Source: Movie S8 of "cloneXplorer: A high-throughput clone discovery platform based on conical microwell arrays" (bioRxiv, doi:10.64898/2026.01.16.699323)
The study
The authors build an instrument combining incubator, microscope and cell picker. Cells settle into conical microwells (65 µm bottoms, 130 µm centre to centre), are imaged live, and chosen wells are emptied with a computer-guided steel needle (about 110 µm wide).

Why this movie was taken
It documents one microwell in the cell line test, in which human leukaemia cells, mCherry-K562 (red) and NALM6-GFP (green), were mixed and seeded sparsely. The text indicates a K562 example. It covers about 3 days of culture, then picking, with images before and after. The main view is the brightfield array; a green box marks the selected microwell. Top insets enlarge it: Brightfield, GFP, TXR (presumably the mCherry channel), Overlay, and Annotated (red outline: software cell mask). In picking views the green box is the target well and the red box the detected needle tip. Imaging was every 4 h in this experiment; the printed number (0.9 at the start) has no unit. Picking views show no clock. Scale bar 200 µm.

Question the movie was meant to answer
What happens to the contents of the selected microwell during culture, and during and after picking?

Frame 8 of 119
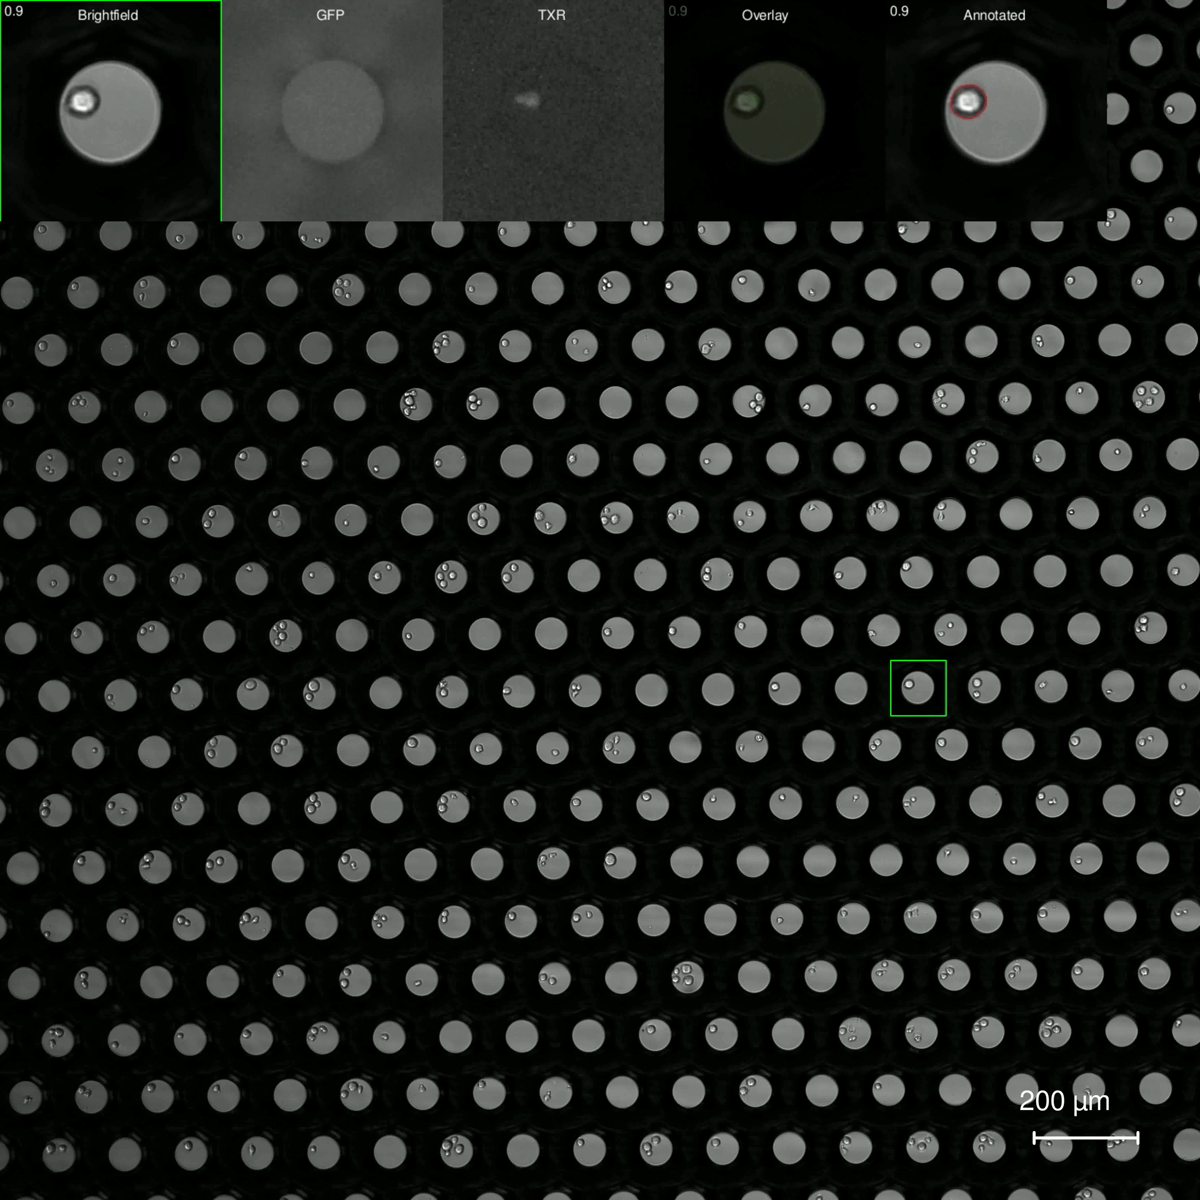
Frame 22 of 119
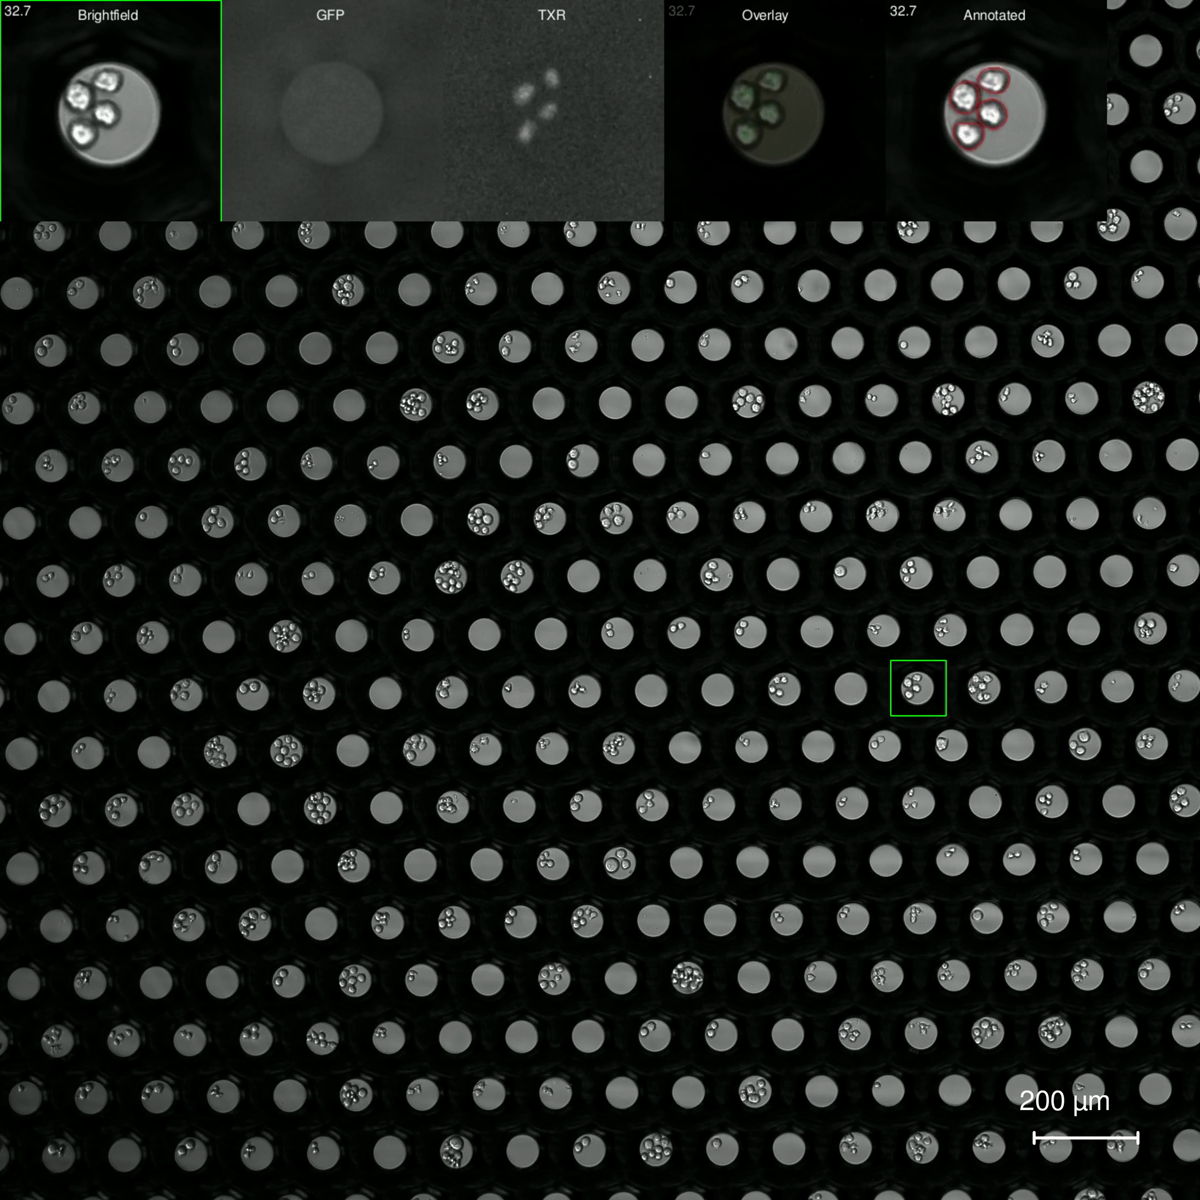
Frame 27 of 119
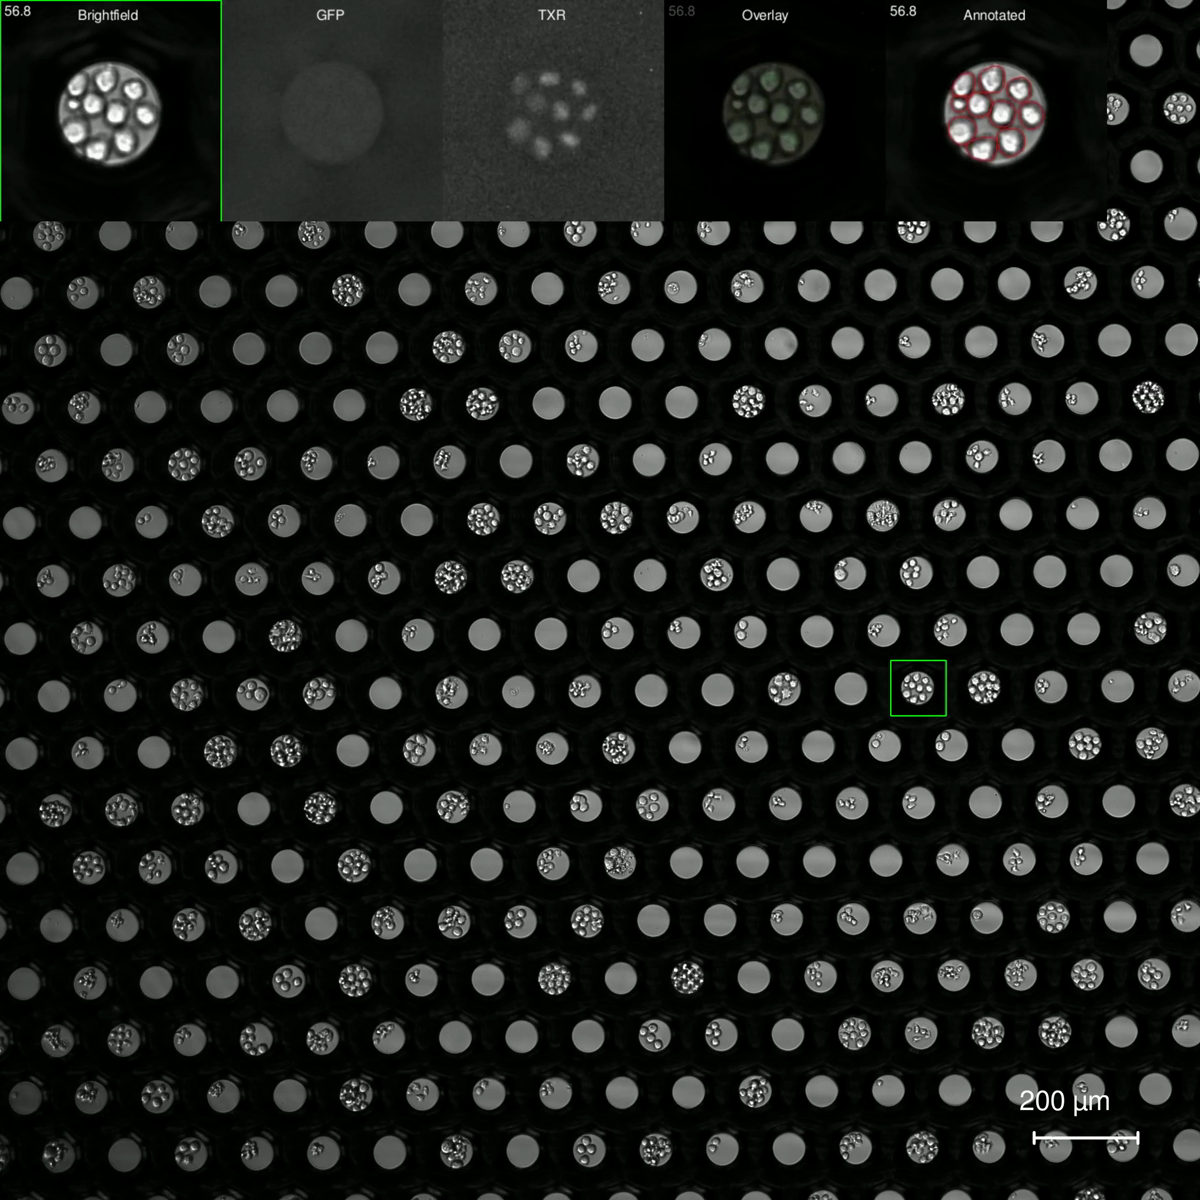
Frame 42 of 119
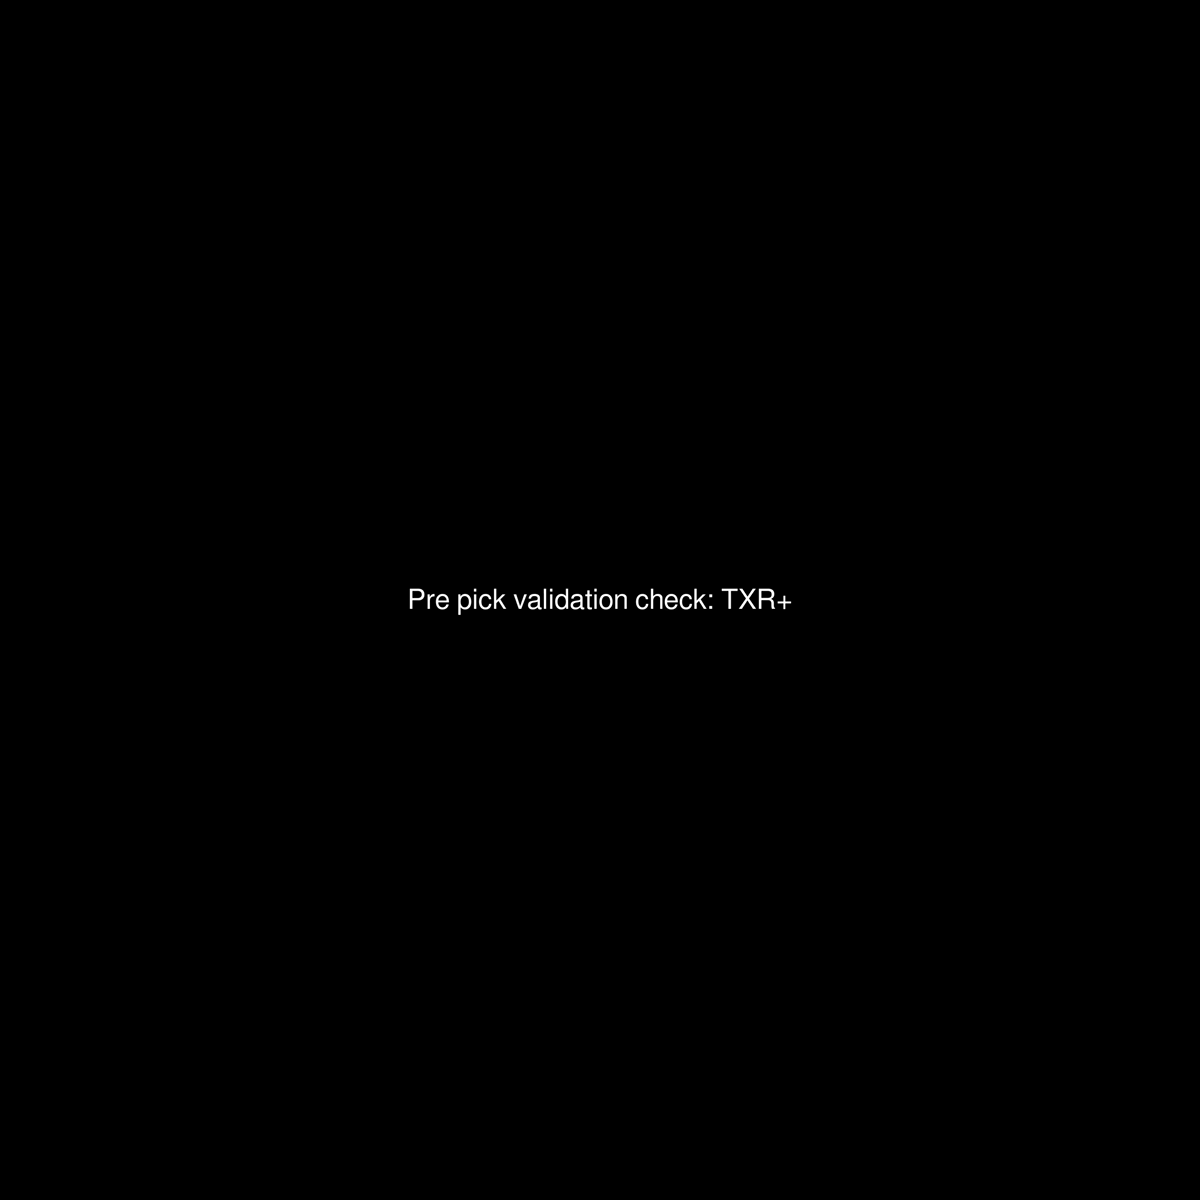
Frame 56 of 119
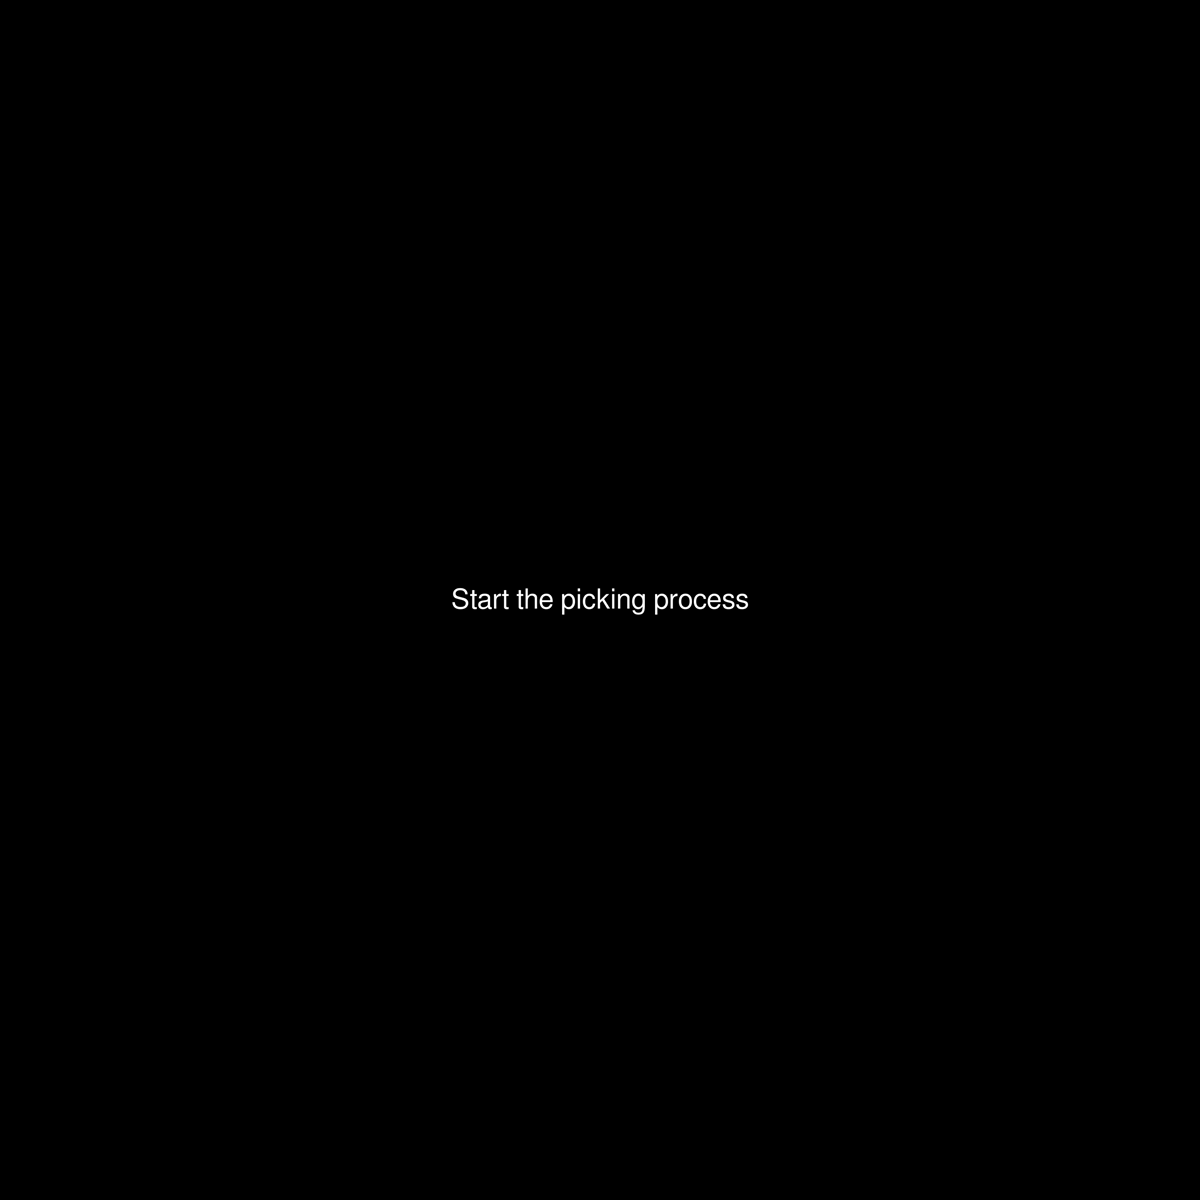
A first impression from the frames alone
At least one pair of true sisters differed by more than one imaging interval in division time. The clone had four cells from 23.1 to 32.7, five at 37.5 and 42.3, and eight at 47.1. If these counts are right and no cell was lost, exactly one of the four cells had divided by 37.5. Its own sister was therefore among the three still undivided at 42.3. This follows from the counts alone and corrects the summary's suggestion that the stagger mostly separates cousins. From the interval bounds, the early cell's cycle lasted about 9.6 to 19.2 clock units and its sister's about 19.2 to 28.8. The units are very probably hours. Unequal inheritance of size, mitogenic signalling or replication stress could split sisters, but the cause is a guess.

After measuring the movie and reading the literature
Leukaemia sister cells can divide hours apart
In one small family of leukaemia cells grown from a single founder, one cell divided about 5 to 14 hours before its twin sister. A minority of neighbouring families show the same thing, and published work already describes such gaps.

What cannot be tested comes first. The movie samples every 4.8 h without a cell-cycle marker, so no cause can be named, and the early cell's sister cannot be picked out among three candidates. The only other scorable movie, S3, shows the five-cell stage in a single frame, so it does not prove a lag above one interval. Movie S13 is too overlapped to score.

What is seen is solid. The selected K562 founder divided between 2.4 and 3.9 h, and both daughters divided between 18.3 and 23.1 h, so the first sister pair kept step. The four granddaughters did not. The insets show four cells at 32.7, five at 37.5 and 42.3, and eight at 47.1. The fifth body is a real daughter: two touching cells of 21.8 px stand beside three of 27.2-27.5 px, half the volume each, as after a division. At 42.3 the pair are still small, and the others have swollen to 29-32.5 px.

The first reader's logic follows. One cell divided at 32.7-37.5; its sister, one of the three left, divided at 42.3-47.1. They differ by 4.8 to 14.4 h. Hours are inferred from the paper's plot of another K562 clone.

How unusual is it? I enlarged other red wells in the same field. Among 22 ordinary single-founder wells, 2 first sister pairs had a proven lag above one interval, 6 were undecided at this sampling, and 14 showed no clear three-cell frame. At the same stage as the claim, four to eight cells, 1 of 10 wells repeated it, five did not, and four could not be decided. Giant-cell wells lagged in 3 of 4. The scoring is one reader's, from small images, in wells chosen for growth, so the rate is rough and could be higher.

A minority of long lags is expected. The nearest paper I opened followed single MOLM-13 leukaemia founders in micro-trenches and found sister differences of 2.3 +/- 2.7 h, roughly exponential, with r = 0.85. By my calculation about 12% of such pairs exceed 4.8 h. MDCK lineages also contain single outliers among granddaughters.

The source paper does not discuss sisters in the passages and figures read; it plots counts and division rates per colony.

Verdict: one real pair in one clone, validly deduced. What remains new is one K562 example of a known behaviour.

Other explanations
(1) Miscount, overlap or fragment: under 3%; half-volume sizes and separate TXR bodies speak against it.
(2) A cell arriving from outside at 37.5: about 2%; one large cell is replaced by two small adjacent ones.
(3) Multipolar division at 42.3-47.1, so only two of the three late cells divided: under 5%; multipolar-looking events occur in giant-cell wells nearby (22, 28). The sisters would still differ.
(4) One specific inherited asymmetry (size, mitogen memory, replication stress) as the main cause: about 10%, untested. Only a weak size hint: the cell nearest the later daughters was largest at 32.7 (26.5 against 24.6-25.6 px), with identity between frames uncertain.
(5) Light damage: cannot be separated here. The paper reports no phototoxicity, tested in T cells, not K562.

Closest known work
PMC6303304 (opened at passages), nearest: single-founder MOLM-13 leukaemia cells in micro-trenches, same measure; sister difference 2.3 +/- 2.7 h, r = 0.85, cycle 19.7 +/- 2.6 h. Same: mostly similar sisters with a tail of long lags. Differs: cell line, better time resolution, hundreds of cells. What is left as new is only one K562 example.
PMC6478688 (opened at passages): outlier cells among granddaughters in MDCK lineages, and one daughter often slower than its sibling. Here the odd cell is early, n = 1.
PMC7018508 (opened at passages): sisters have similar cycle lengths; partitioning noise can separate them.
PMC6299096, PMC12271079, PMC5364389: search abstracts only, not opened.

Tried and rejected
Hidden sixth cell or fragment at 37.5 and 42.3: not found. Automatic outline counts were rejected in crowded frames (6 at 42.3, 10 at 51.9, 12 at 56.8) because gaps between outlines filled; counts there are by eye. Wells with a second object at the start were left out. Wells 32, L0, L4 and L8 had not reached four cells in the frames viewed, and L1's daughters seem to re-merge; none were scored. Total outlined volume does not rise steadily (cells swell before mitosis), so it was not used as a test. Three searches found no K562 sister timing, which is weak evidence of absence.

